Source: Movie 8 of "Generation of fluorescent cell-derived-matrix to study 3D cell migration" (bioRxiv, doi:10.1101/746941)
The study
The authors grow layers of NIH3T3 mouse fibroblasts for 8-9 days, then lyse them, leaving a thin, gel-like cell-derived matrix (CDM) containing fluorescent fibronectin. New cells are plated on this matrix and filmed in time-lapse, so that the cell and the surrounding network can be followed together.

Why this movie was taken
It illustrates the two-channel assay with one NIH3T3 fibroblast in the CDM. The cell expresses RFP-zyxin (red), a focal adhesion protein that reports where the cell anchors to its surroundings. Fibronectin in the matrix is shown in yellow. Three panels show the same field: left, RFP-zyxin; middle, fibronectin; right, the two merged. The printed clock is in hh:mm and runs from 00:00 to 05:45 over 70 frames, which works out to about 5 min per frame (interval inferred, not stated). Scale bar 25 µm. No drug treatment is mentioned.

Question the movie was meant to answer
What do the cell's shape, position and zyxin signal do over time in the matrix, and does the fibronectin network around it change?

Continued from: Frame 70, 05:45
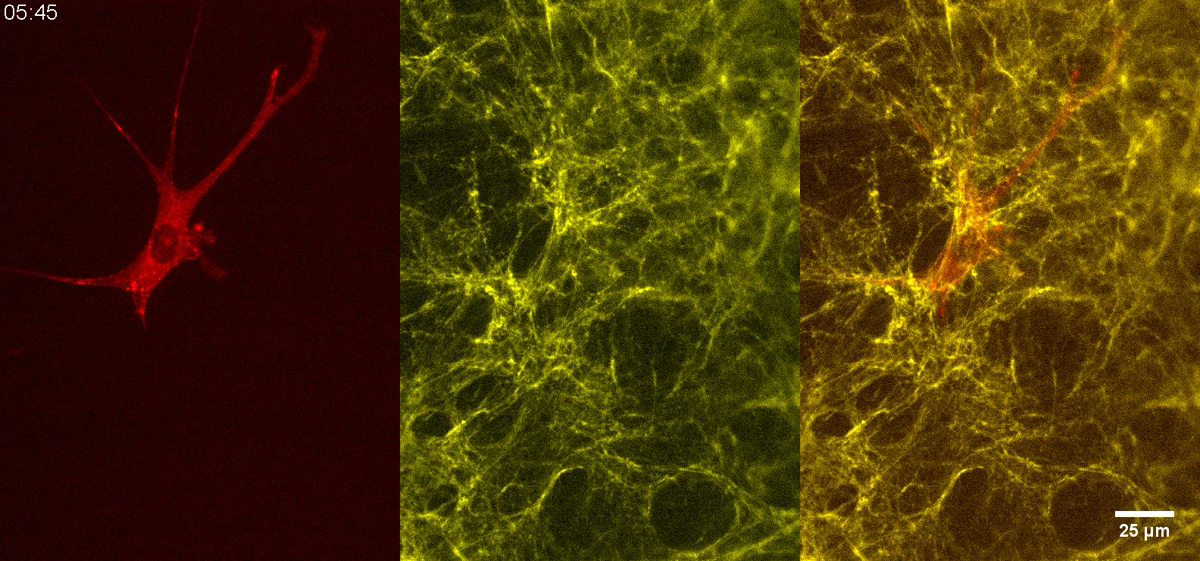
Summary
The fibroblast crawls by gripping fibronectin through integrins, extending slender branches, probably by actin assembly, and contracting until its rear grips yield. Over 05:45 its nucleus moves roughly 65-70 µm toward the forked end, averaging about 12 µm/h, while the cell stays about 140-150 µm long.

Progress comes in steps. The tail slips at 00:05, stretches by 00:45 and lets go by 01:05. A rear probe grows at 01:20 and is withdrawn by 01:40, while the body only creeps. The body advances by 02:00, stalls near 02:45, and the rear zyxin streak slides forward by 03:15. From 03:50 to 04:15 the front keeps probing while the body stalls; tail release at 04:20-04:30 then restarts it. A front zyxin spot slips after 05:20 as the body slows again.

Fibronectin beside the arm and body is carried forward in small steps of about 1-2 µm, largest when the body advances.

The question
Largely answered. Shape and position are clear: 00:00, 02:45 and 05:45 show the forked arm leading, its branches lengthening, and the tail and lower side process withdrawing. Zyxin streaks and spots repeatedly form, slide and vanish, but changing brightness and a strong cytoplasmic pool prevent measuring adhesion load.

The network does change. By the end, fibronectin alongside the arm lies roughly 10-13 µm forward, and the bundle beside the upper side process and the upper edge of the large gap across from it roughly 8 µm. Fibres well behind the cell move about 1 µm and those at the far side about 3 µm, arguing against stage drift. The shift near the cell runs largely in step with the nucleus and pauses in the 03:50-04:15 stall, with about 1 µm of recoil. Traction by this cell is the likely cause, but depth, force and a cell-free control are missing.

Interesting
1. Tail release precedes body movement. From 04:15 to 04:45 the tail gives way 5-10 min before the nucleus advances, so rear adhesion may set the pace. I am moderately confident of the order, less of the cause. Cutting the tail with a laser during a stall should trigger advance.

2. A rear zyxin streak moves about 20 µm between 02:20 and 03:15, while fibres beside its path move only about 1 µm and the nucleus about 9 µm. It is probably a sliding adhesion rather than one riding on dragged matrix, although it could lie at another depth. Imaging zyxin with labelled integrin and nearby fibres every few seconds would test this; myosin inhibition should stop active sliding.

3. The rear regrows at 01:20, past its 00:45 position but within the ground the tail held at 00:00, then withdraws by 01:40. Polarity may stay flexible, or the tail may follow a leftover strand or track, with adhesion strength deciding which protrusions survive. I am confident of the probe but not of this selection. A Rac activity sensor with membrane and adhesion markers, plus local Rac activation at the tail, would test it.

